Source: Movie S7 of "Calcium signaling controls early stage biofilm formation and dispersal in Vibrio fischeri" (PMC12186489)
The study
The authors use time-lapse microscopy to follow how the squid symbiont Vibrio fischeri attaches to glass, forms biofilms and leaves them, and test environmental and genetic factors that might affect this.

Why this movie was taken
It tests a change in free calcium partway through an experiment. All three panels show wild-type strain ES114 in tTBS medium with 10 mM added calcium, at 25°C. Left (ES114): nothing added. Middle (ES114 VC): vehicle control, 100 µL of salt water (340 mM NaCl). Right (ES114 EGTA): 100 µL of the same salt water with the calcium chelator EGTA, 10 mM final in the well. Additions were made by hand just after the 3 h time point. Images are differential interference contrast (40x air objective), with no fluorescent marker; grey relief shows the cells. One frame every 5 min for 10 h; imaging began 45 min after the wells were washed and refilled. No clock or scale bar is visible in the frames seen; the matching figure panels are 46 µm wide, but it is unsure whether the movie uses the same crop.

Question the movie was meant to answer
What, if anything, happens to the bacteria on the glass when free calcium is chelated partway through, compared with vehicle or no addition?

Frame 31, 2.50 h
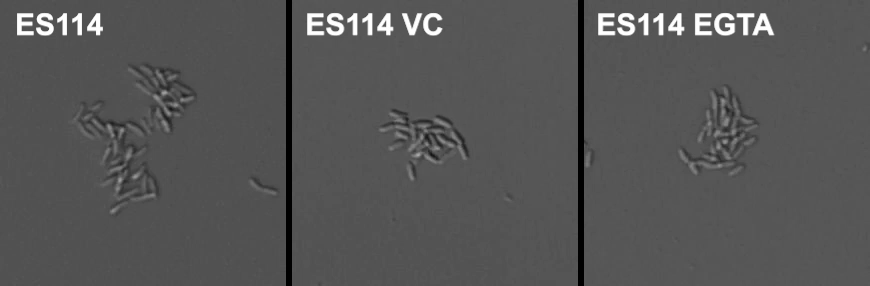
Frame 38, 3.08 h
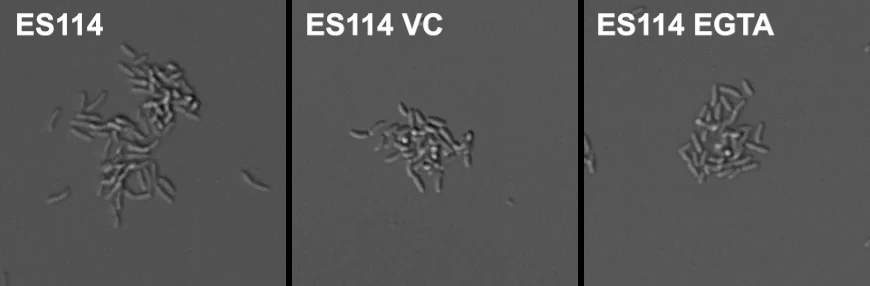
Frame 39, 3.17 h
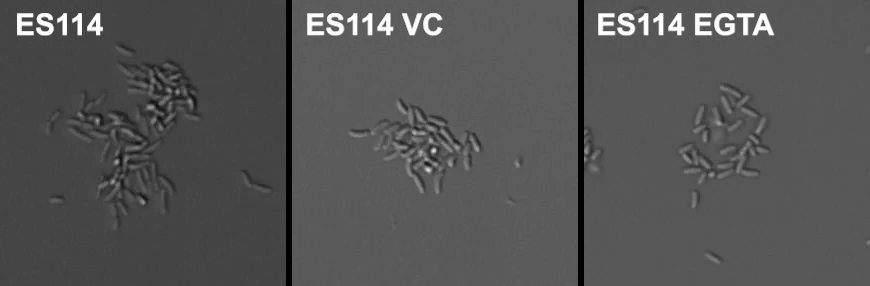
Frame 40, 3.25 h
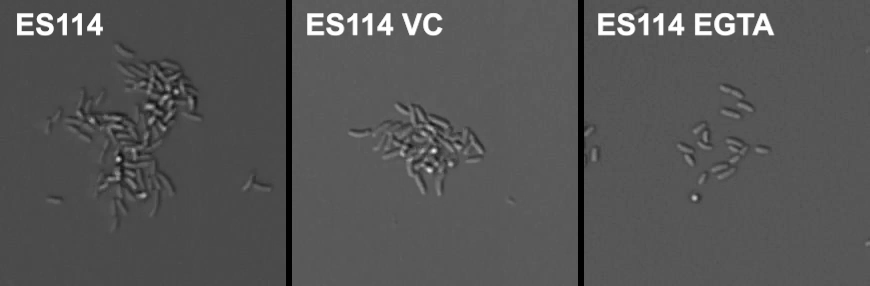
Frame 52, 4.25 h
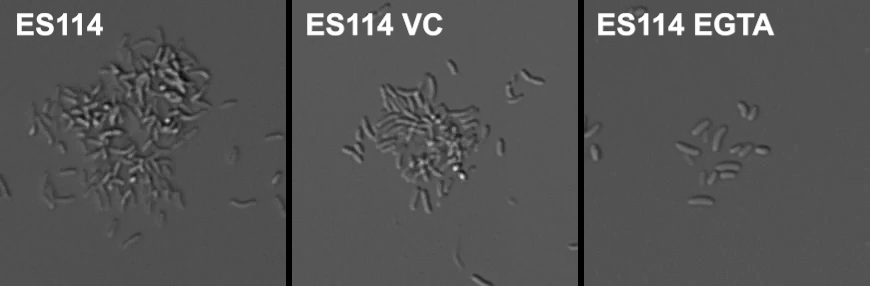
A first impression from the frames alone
Calcium chelation releases most attached cells within minutes, starting in the crowded centre. Frames show an intact, crowded colony at 3.08 h. By 3.17 h its centre is open and surrounded by a broken ring, about eighteen rods are left at 3.25 h, and the number is nearly stable by 3.42 h. The vehicle and untreated colonies stay packed over the same minutes. Inference: a continuously calcium-dependent bond holds most cells, and it fails faster than new gene expression would easily explain. The centre-first order suggests that tipped or overlapping cells depend most on calcium, for example on cell-to-cell or matrix links, while cells lying flat on the glass have a second or slower bond. Unfolding of a calcium-binding adhesin fits established knowledge from other bacteria, but the molecule is not shown here.

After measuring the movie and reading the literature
Removing calcium empties a bacterial cluster within minutes
When free calcium was tied up, about 25 of roughly 40 bacteria in the one fully visible cluster left the glass within about 20 minutes, which the authors already report as rapid dispersal, while the impression that the centre leaves first rests on one frame of one cluster.

What is missing comes first: this movie has one full EGTA colony, and none of the three other movies I opened contains EGTA. Replication, a calcium-saturated EGTA control and second-scale imaging could not be tested, so the bond is inferred.

The fast loss is real. The colony went from about 40 rods at 3.08 h to 32, 18 and then 15 at 3.42 h, a loss of about 25 of 40 (hand counts). Vehicle and untreated colonies kept growing. The vehicle well received the same volume, so handling alone is a poor explanation.

The claim that the centre leaves first is weak. At frame 39 there is a cavity: relative to frame 38, the core keeps 0.64 of its cover and the rim 0.76. Yet cell area has fallen only about 10% and some cells lie outside the old outline, so part of this is loosening. One frame later rim and core are at 0.43 and 0.40. Depth tests at frame 39 give p from 0.002 to 0.66 according to the cut-off, on untracked cells. One comparison goes against me: when colonies disperse by themselves, the core clearly loses more than the rim in only 2 of 11 panels, while the rim loses more in 7. The EGTA order is therefore unusual, but it is one colony in one frame.

Speed does not identify a mechanism. With calcium present, all 11 spontaneously dispersing panels lost 33-74% of textured area in one frame; EGTA lost 44%, and six lost as much or more. Fig S5 shows similarly steep collapse. Failure of a calcium-supported bond is plausible, since RTX adhesins elsewhere need calcium for rigidity. Rapid CasA/c-di-GMP signalling, which the authors favour for dispersal, is not excluded. SYP, cellulose and LapV are dispensable for early attachment.

Retained cells are mixed. About 3 of 15 lengthened with no division seen, 2 seem to split, and many could not be followed. One stood upright and lay down again. I no longer suggest a general growth change.

The paper already states rapid dispersal after EGTA (Fig 7A, Movie S7). It gives no counts or order in the passages read. Nearest outside work: EGTA removes Aeromonas aggregates, and V. cholerae dispersal begins at the edge and leaves about a quarter of cells. I judge this a correctly seen, already reported result with an over-read spatial detail.

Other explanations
1. Fast CasA/c-di-GMP signalling starts normal dispersal (about 0.35; may coexist). For: natural dispersal is as abrupt; CasA needed for stable attachment and overexpression blocks dispersal. Against: release starts in the first frames after addition; most spontaneous panels (7 of 11) lose the rim first, EGTA did not. No c-di-GMP readout.
2. Flow or handling alone (about 0.05). For: cells shift and brightness jumps at frame 39. Against: vehicle colony intact after the same volume.
3. Core cells use a calcium-dependent cell-cell bond, flat cells a slower glass bond (about 0.18). For: one-frame cavity, two significant cut-offs, order unlike 9 of 11 spontaneous panels, end-on decline 6 to 2. Against: even by frame 40; cut-off dependent; a retained cell stood up and lay down; N = 1 colony.
4. Retained cells differ in physiology (about 0.2). For: about 3 of 15 elongate without visible division. Against: 2 of 15 seem to split, most could not be followed, Fig 7B bulk growth is normal.
5. Killing or lysis (about 0.02): Fig 7B and later cell numbers argue against it.
6. pH or another metal (about 0.1): no Ca-EGTA control.

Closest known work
Nearest: PMC12186489 (opened; source): same experiment, same rapid release. Left as new: only counts, the comparison with spontaneous dispersal and a weak one-frame cavity.
PMC11627390 (opened): V. cholerae disperses from the periphery, then radially at random; about 25% stay, enriched in the core. Same: a retained minority. Differs: spontaneous, slow, 3D, outside-in.
PMC7239862 (opened): Aeromonas hydrophila aggregates disappear with EGTA and need RTX adhesin RmpA. Differs: species, bulk assay.
PMC7493085 (opened): calcium stiffens RTX extenders; mechanism only.
PMC8546588, PMC8576532 (opened by keyword): V. fischeri calcium work; no match for EGTA.
PMC10746223 (abstract only): P. aeruginosa native dispersion leaves central voids.

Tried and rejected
Centre-first by cover, by counted cells and against 11 spontaneous panels: not robust but not excluded. Drift as cause: shifts small. Left-edge neighbour as replicate: sliver only, area 230 at frame 38, 433 at 39, 295 at 40, inconclusive. 'Too fast for gene expression' as proof: rejected, spontaneous dispersal is equally abrupt. My own general 'retained cells stop dividing' idea: narrowed after 2 of 15 seemed to split. EGTA replicate plots: none found.

